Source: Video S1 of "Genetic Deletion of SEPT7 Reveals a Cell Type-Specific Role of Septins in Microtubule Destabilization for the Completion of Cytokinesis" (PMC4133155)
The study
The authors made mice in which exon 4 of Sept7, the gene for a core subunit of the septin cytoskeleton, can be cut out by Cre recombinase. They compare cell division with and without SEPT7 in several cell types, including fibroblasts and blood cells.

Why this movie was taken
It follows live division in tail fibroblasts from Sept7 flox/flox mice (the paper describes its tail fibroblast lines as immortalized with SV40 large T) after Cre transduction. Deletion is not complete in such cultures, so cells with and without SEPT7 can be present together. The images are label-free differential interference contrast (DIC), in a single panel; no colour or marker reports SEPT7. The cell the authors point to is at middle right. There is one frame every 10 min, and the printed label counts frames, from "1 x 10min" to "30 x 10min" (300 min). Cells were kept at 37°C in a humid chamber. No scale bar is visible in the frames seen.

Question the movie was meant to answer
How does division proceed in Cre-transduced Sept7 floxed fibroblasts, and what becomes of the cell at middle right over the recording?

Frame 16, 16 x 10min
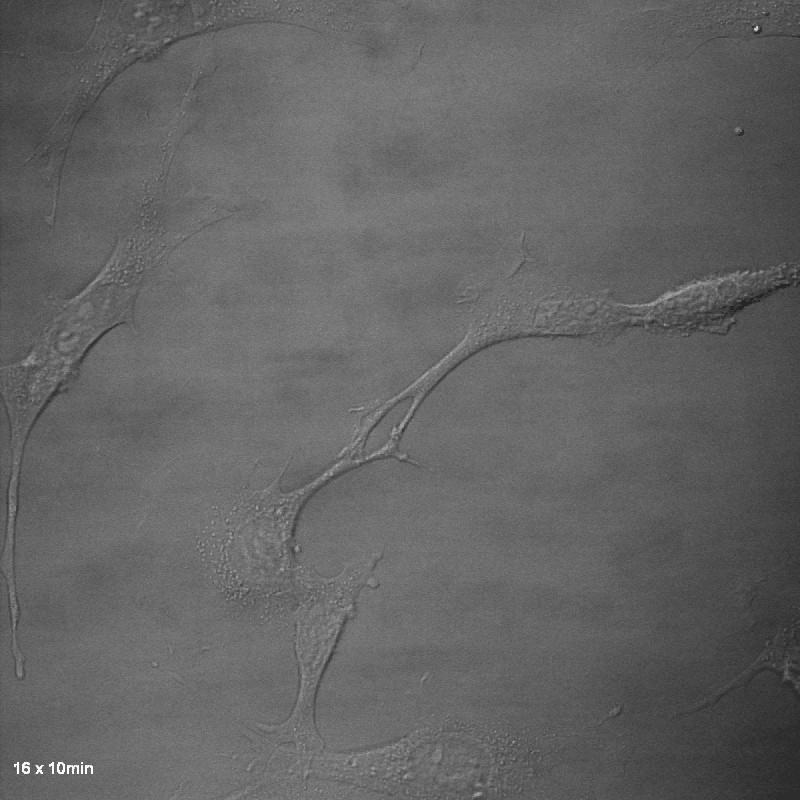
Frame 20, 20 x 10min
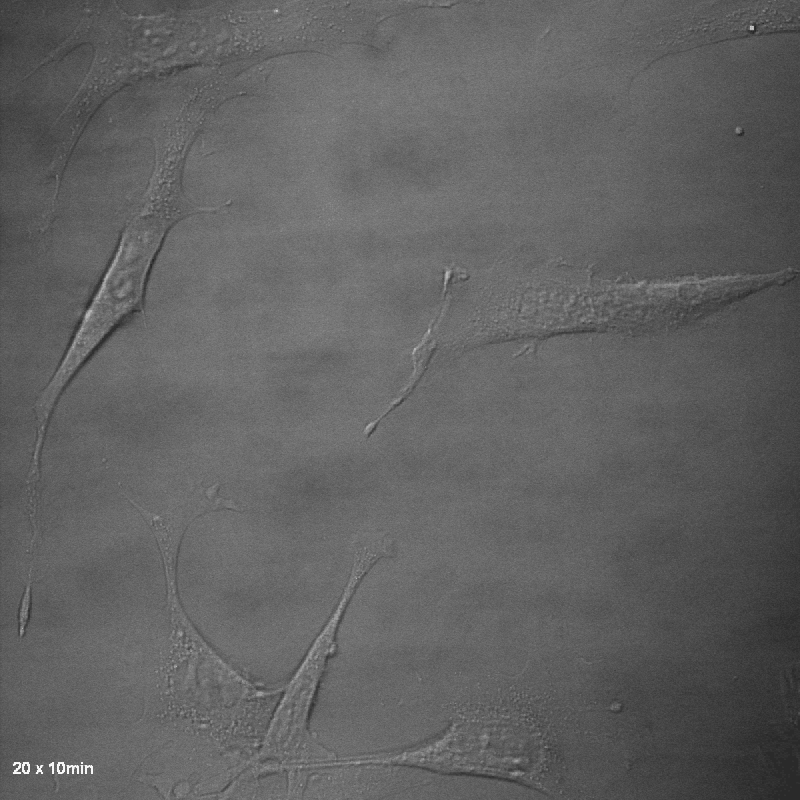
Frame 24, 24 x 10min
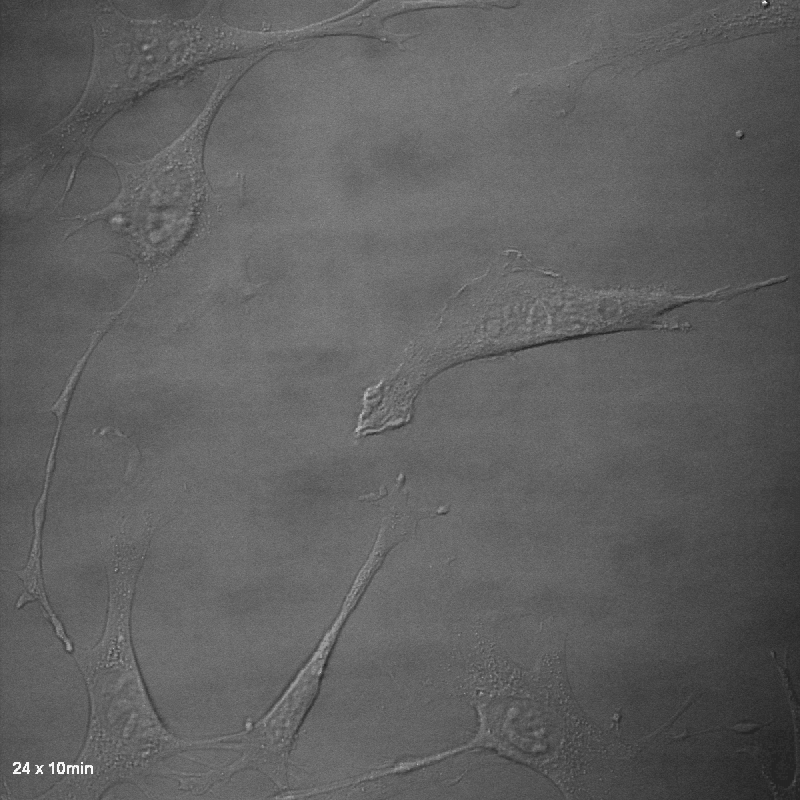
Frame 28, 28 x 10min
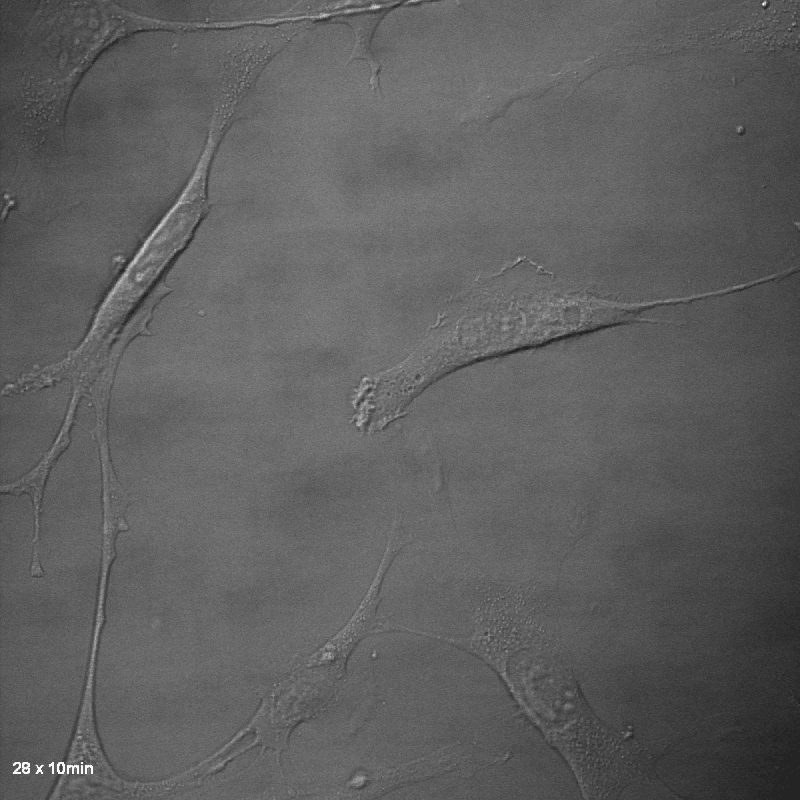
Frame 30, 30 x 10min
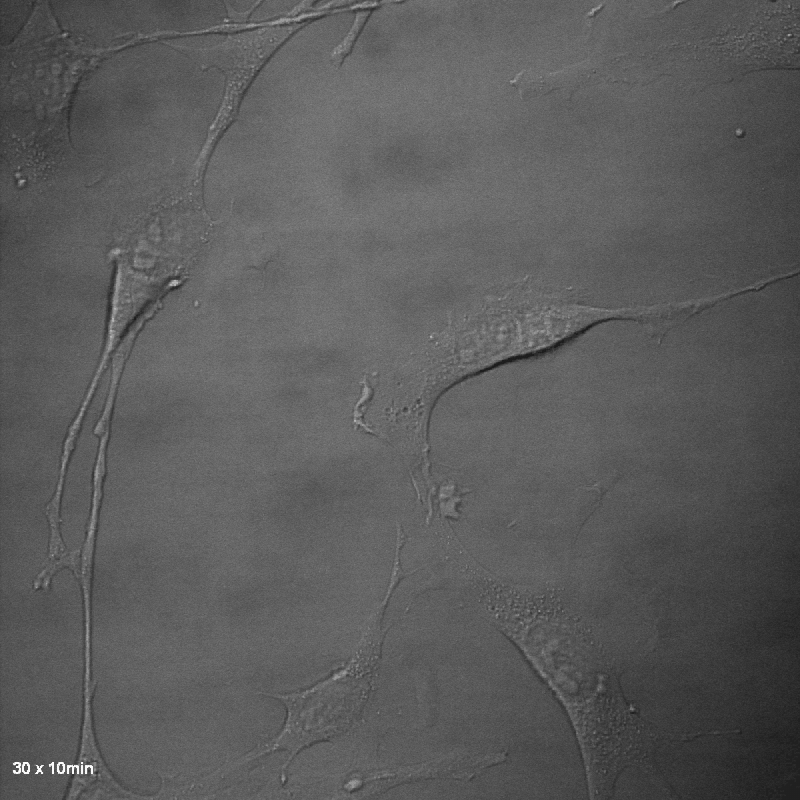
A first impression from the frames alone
The snapped tether's tip stays pinned at one spot and the new front is built there. Frames: a strand junction or thick node lies on the link to the upper daughter at 16-17. After the snap, the stub tip at 19-20 sits at nearly the same place, and the ruffling front of 21-30 stays there with almost no advance or recoil. A speck to the upper right keeps its position, so stage drift is not the cause. Inference: the stub may not have turned into a front through recoil. The node may already have been a substrate adhesion of the left body, with the tether breaking on the other cell's side. The site then recruited protrusive actin yet stalled for about 100 min. This alters the earlier reading that the break itself triggered the front.

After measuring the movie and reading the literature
Snapped tether's stub stays put, then ruffles
In one movie, when the one strand joining two neighbouring fibroblasts snapped, the stub left on one cell did not spring back and that cell later ruffled at the same spot, but whether the spot was glued down before the snap could not be shown.

This rests on one event: one tether, one break, one cell, one movie, with no other movie to repeat it.

Two neighbouring fibroblasts meet and part. The left body of the middle-right cell, the one the authors follow for failed division, comes into contact with the upper daughter of a nearby mitosis at frames 13-15. As that daughter moves away the contact is drawn into strands and then a single tether, which breaks between frames 18 and 19.

What is seen holds up. A fixed speck shows jitter of a few pixels but no drift. After correction, the stub's end lies where a step was visible one frame before the break, and stays within 6 px along the tether axis in 11 of 12 frames afterwards. On the other side about 170 px of strand disappears into the daughter in the same interval, so a recoil would have been noticed. From frame 21 the stub's end ruffles, and the thick right side of the cell moves nearly 200 px toward it. Two corrections: the frame 16-17 junctions lie 12-40 px away, so the exact site is fixed only from frame 18; and the front is not frozen, creeping 17-20 px left and branching downward at the end.

What is untested is the adhesion. No marker reports it. I tried one test in the pixels: a taut strand held to the substrate should bend there. A guided fit looked favourable, but an unguided trace placed the frame-17 bend about 45 px away, and the frame-18 bend at the site was no larger than in control strands. That test came out against the claim or at best says nothing. An attachment after the break is very likely, since the end does not move while the body does; before the break it is about even odds.

The idea that the site built and then stalled the front is weaker. The cell's left edge already ruffled without net advance in frames 4-11, before contact, and ruffling at the stub begins only after the break, so loss of tension or contact may still be the trigger.

The source paper does not describe the event; I looked at Figures 2, 3, S3, S4 and S11 and searched its text. Nearest known is the advance and pause of lamellipodia at filopodial adhesions in fibroblasts, followed by respreading along anchored retraction fibres. Hemocytes retract on both sides when they separate. What remains new is only the setting, a broken cell-cell tether, seen once. I rate it ordinary, well-measured behaviour of modest interest.

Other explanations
(1) Attachment formed only at or just after the break: fits everything seen after frame 18; against it only the coincidence of the frame-18 step with the tip; about 40%.
(2) Recoil and return between frames: would need return to within a few px in 10 min; nothing supports it; about 7%.
(3) The break (lost tension or contact) triggered the ruffling, the anchor being passive: ruffles start two frames after the break, as predicted; pinning does not refute this; about 45% as contributor.
(4) This cell's usual left lamella resuming: it ruffled with no net advance at x 402-423 in frames 4-11, and its free edge had reached x 371-382 in frames 12-13, before contact. So the 'stall' needs no special cause; about 55% as contributor. (3) and (4) can both hold.
(5) Drift or camera-fixed feature: excluded.
(6) SEPT7-specific: untestable; no marker and no control movie.

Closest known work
Nearest: PMC4167701 (opened, passages). In spreading fibroblasts the lamellipodium advances along a filopodium to its integrin adhesion and pauses at that adhesion's distal end; non-adherent distal tips deteriorate. Same: an anchored end limits where the edge advances and pauses. Differs: filopodia, labelled integrin, tens of minutes. Left as new: only that the anchored end here is the stub of a broken cell-cell tether, seen once, without an adhesion marker.
PMC7614879 (opened, passages): daughters respread along retraction fibres tethered at their tips; no broken contact.
PMC5988567 (opened, passages): in neural crest collisions matrix adhesions near the contact disassemble and tension builds until separation; ablating matrix adhesions in protrusions gives recoil; cites the Harris versus Abercrombie-Dunn dispute on whether adhesions persist near the contact.
PMC4398973 (opened, passages): colliding hemocytes both retract on separation; here only one side does.
PMC4761371 (opened, review passages): paralysis of ruffling and tension at fibroblast contacts.

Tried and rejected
Tether bend as proof of an anchor: dropped after the unguided trace and 9 control traces; the earlier guided fit also placed the two bends about 23 px apart. Whole-cell segmentation for the tip cut off the thin stub; replaced. Lower daughter's tip as a second pinned example: detector jumped between y 547 and 460, not used. Neck between the two bodies: 32-39 px in frames 15-18, 41-50 px in 19-24, near the break in time, but widening had begun earlier and n = 1, so no causal claim. Nine literature searches found no report of a broken intercellular tether's anchored stub becoming a front; older fibroblast work may lie outside the index.

